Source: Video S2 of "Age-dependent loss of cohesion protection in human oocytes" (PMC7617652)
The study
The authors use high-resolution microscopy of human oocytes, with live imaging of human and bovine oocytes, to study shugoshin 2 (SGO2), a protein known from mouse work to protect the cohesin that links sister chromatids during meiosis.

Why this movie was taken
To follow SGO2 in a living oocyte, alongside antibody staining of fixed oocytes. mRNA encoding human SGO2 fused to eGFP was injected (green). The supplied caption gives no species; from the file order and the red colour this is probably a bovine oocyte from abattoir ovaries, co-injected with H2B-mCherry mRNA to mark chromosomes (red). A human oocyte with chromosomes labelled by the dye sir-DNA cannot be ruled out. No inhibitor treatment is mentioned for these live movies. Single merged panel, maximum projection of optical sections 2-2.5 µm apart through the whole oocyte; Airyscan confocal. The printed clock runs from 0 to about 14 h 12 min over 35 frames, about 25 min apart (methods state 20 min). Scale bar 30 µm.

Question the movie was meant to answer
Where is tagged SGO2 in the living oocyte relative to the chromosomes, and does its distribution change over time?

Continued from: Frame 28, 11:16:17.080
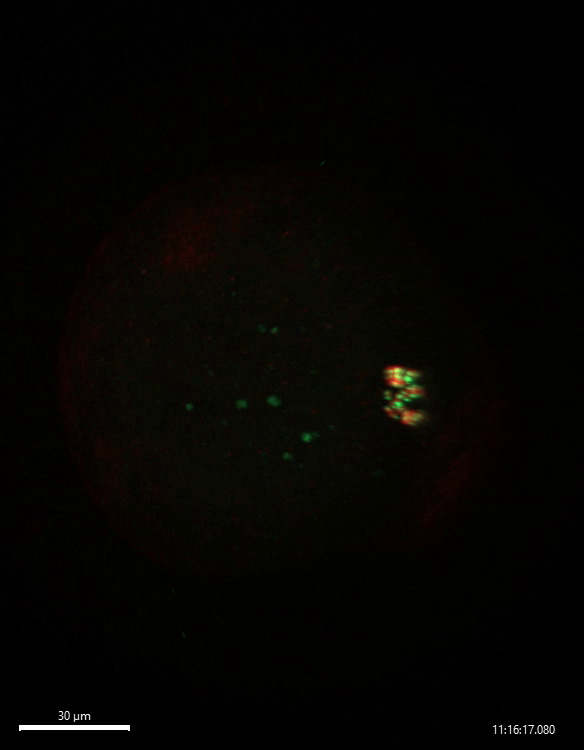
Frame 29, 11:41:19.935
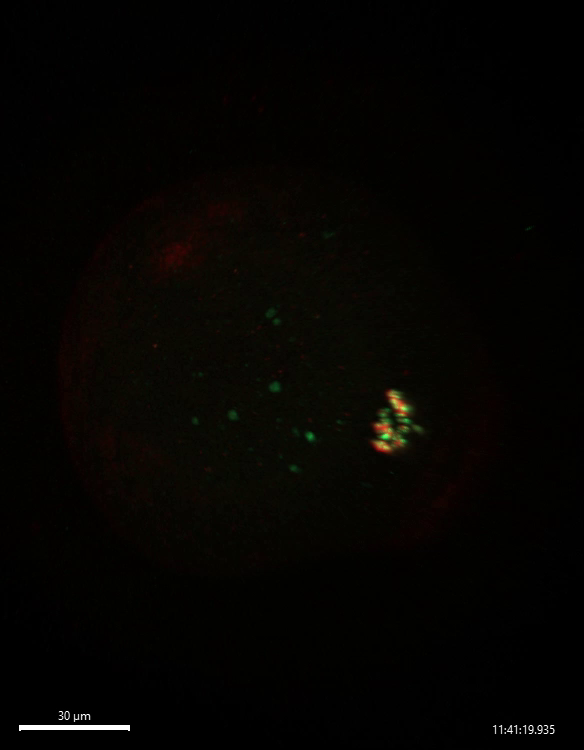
The oocyte still holds its homologues together: the chromosome set has rearranged without dividing. The middle lobes that bridged its two ends now form an irregular loop around a narrow chromatin-poor slit. Its length is unchanged at about 17 µm, and chromatin still connects both sides, so a tilted plate with gaps between bivalents fits better than anaphase I. One small, SGO2-rich body with weak chromatin signal now protrudes toward the nearby cell edge. It may be a poorly aligned bivalent, which could delay anaphase, but a brief shift in depth could also expose it.

SGO2 stays in many foci along both sides of the slit, with no loss. Its streaks, and several nearby cytoplasmic bodies, now slant the same way, which supports motion during the optical stack as the cause.

The set moves about 7-8 µm, slower than before, while cytoplasmic bodies shift 1-5 µm in diverging directions. Rigid rolling alone cannot do this, so local cytoplasmic flow probably contributes.

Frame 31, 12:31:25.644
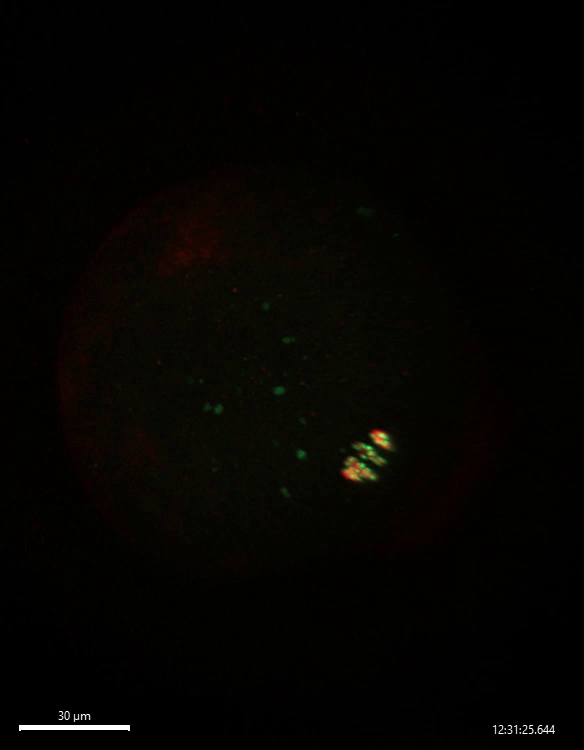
The oocyte still shows no clear anaphase: its chromosomes have re-formed from a loop into three groups in a row, separated by gaps of about 1-2 µm. The row stays about 17 µm long, so the end groups have not moved apart, and the middle one remains between them. The row turns to lie parallel to the nearby cell edge, with each group elongated toward that edge. A tilted metaphase I plate with bivalents stretched along a spindle pointing toward the cortex could look like this, although motion during the stack may exaggerate the stretching. Early anaphase along the row is less likely, but not excluded. The protruding small body is no longer distinct, having rejoined or become hidden.

SGO2 persists as foci in all three groups, strongest relative to chromatin in the middle, with no sign of loss.

The set moves about 7 µm, then 5 µm. Nearby cytoplasmic bodies shift 5-7 µm overall in a similar direction, but an upper pair spreads from 3 to 11 µm apart, supporting local flow over rigid rolling alone.

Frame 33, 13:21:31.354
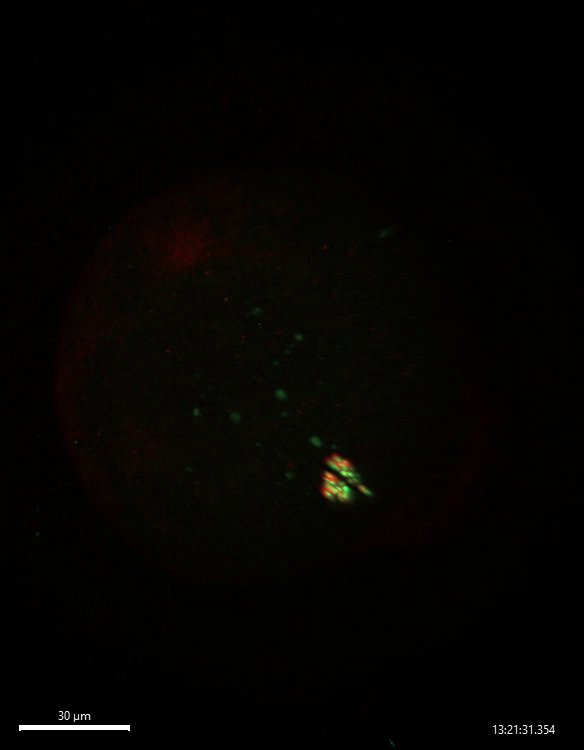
The oocyte still shows no anaphase I: its three chromosome groups have drawn closer together rather than separating. They now form two closely packed groups divided by a narrow cleft, and the end-to-end extent along the former row falls from about 17 to 12 µm. This makes early anaphase along that row, which I had left open, unlikely; a metaphase I plate rearranging or tilting fits better. A small chromosome body emerges toward the cell edge in the first 25 minutes and is now a thin tail joined to one group. It may be a poorly aligned bivalent, possibly the one seen at 11:41.

SGO2 persists as bright foci in both groups and the tail, without clear loss. In both groups SGO2 lies toward the cell edge relative to the chromatin; this shared shift suggests a channel offset more than redistribution.

The set moves about 6 µm, then 3 µm, while the nearest cytoplasmic body moves about 5 µm the opposite way along the cell edge, and another pair spreads from 3 to 10 µm apart. Local flow, not rigid rolling alone, must contribute.

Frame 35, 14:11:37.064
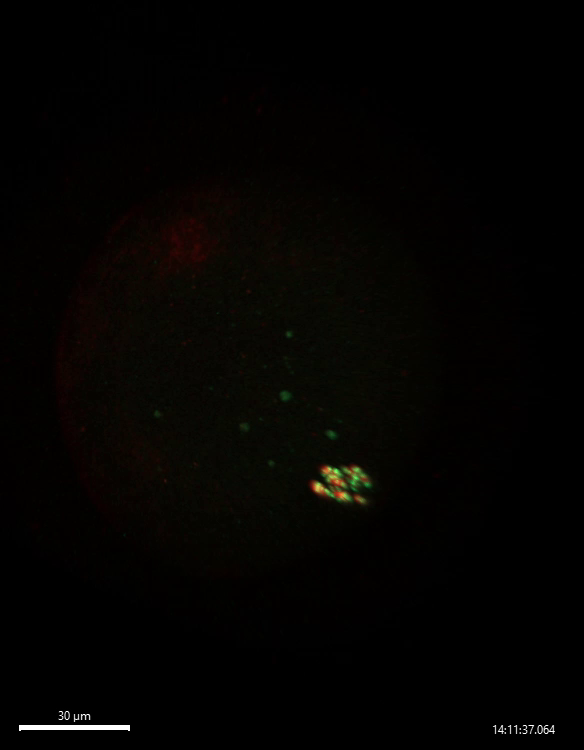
The oocyte ends the movie without visible anaphase. Its chromosomes branch into an irregular Y, then gather into a lobed patch of about 17 by 11 µm. Small gaps run between the lobes in several directions, and no two sets part, so bivalents reshuffling or a tilting plate fits best.

SGO2 remains in many foci throughout. Its shared displacement from chromatin toward the cell edge persists despite this rearrangement, again favouring a channel offset. SGO2 signal on the chromosomes is now roughly tenfold its value at 0:00, against about 2.4-fold for chromatin, so tagged SGO2 has accumulated there; without anaphase the movie cannot show what happens to it when cohesin opens. Slow progression, a checkpoint delay or excess tagged SGO2 could explain the wait; so could metaphase II arrest, though no polar-body chromatin is evident.

The chromosomes move only 1-2 µm, and at 13:46 the bulge beside them is still in place. It is missing at 14:11, but the faint surroundings on that side vanish too, so the last optical stack is probably incomplete and does not show the bulge retracting. Two cytoplasmic bodies spread from 10 to 23 µm apart, supporting local flow. Another touches the chromosome set in projection at 13:46 and lies clear of it at 14:11. None visibly joins the chromosomes; their identity remains open.

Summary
Meiotic chromosomes stay paired until separase opens cohesin. In mouse, SGO2 recruits PP2A, which shields centromeric cohesin through the first division. This oocyte, probably bovine and about 110 µm across, never visibly reaches anaphase. At 0:00 its condensed chromosomes form a compact mass about 12 µm across near the periphery, with one small body outside it that is no longer distinct by 2:55. Clefts at 6:15, 7:30 and 9:36 and a three-group row at 12:31 look like possible separation, but each closes or rearranges. Tilting plates and shifting bivalents explain them better. The set loosens to about 18 by 16 µm at 9:36 and ends at about 17 by 11 µm.

The cell itself changes shape. From about 3:45 to 8:45 a broad bulge forms, collapses and re-forms on different flanks, moving the edge by 10-18 µm while neighbouring flanks flatten; it then holds its place until at least 13:46. The chromosomes wander with and beyond these changes, at up to about 1 µm per minute and with repeated reversals. Cortical contraction, local flow, spindle transport and rolling may all contribute. SGO2 stays on the chromosomes throughout, and no polar body is evident.

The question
The movie answers partly. Tagged SGO2 sits in discrete foci on the chromosomes, with a separate set of cytoplasmic bodies in its channel that never visibly joins them. Its distribution persists but its amount changes: chromosomal SGO2 signal rises roughly tenfold against about 2.4-fold for chromatin, mainly at 3:20-5:25 and 9:11-11:16, with a shared dip of both signals at 7:55-9:11 that fits greater depth. Resolvable foci rise from about 10 to about 20 as the set loosens. The cytoplasmic bodies do not brighten, so a general gain change is unlikely; continuing translation and loading is the simplest reading. In mouse, centromeric SGO2 also builds up through prometaphase I (PMC12436617).

Centromeres or kinetochores are the likely sites, but without a marker, and with projection and a channel offset of about half a micrometre, the movie cannot prove this. Without anaphase it cannot show how SGO2 behaves when cohesin opens.

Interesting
1. The bulge shifts around the cell and the chromosomes travel and reverse (3:45-8:45, with the longest run at 8:45-9:36). In starfish oocytes a band of myosin contraction crosses the cell (PMC5636809), and in mouse eggs nearby chromosomes induce a cortical actin cap and myosin ring (PMC3179692); something similar may act here. The oocyte in the companion movie stays round, its chromosomes move only about 0.5-4 µm per 25 minutes over most of its first 11 hours, and they separate at about 11-12 h. It is larger (about 135 µm), so species or stage may differ. Moderately sure of real movement; rolling remains possible. Test: label spindle, actin and membrane in 3D with fixed reference beads, then inhibit actin or myosin.

2. The chromosomes loosen and regroup without dividing (9:36-14:11) while SGO2 is at its highest. Unstable alignment could keep the spindle checkpoint active, or excess SGO2 could delay anaphase. Low confidence, since tilt mimics loosening and the stage is unproven. Test: track kinetochores in 3D, vary the mRNA dose, inject tag-only controls and inhibit the checkpoint kinase MPS1.

3. Distinct cytoplasmic bodies thin out modestly, from about 13-16 in the first two hours to about 9-14 near 13:00-13:46; the six seen at 14:11 are unreliable because that stack looks incomplete. They may disperse, fuse, bleach or leave focus. A crescent of chromatin-channel signal along the bulge (strongest 10:26-11:16) is also unexplained. Low confidence in the causes. Test: image uninjected oocytes for autofluorescence, stain endogenous SGO2, and photobleach or photoconvert single bodies.

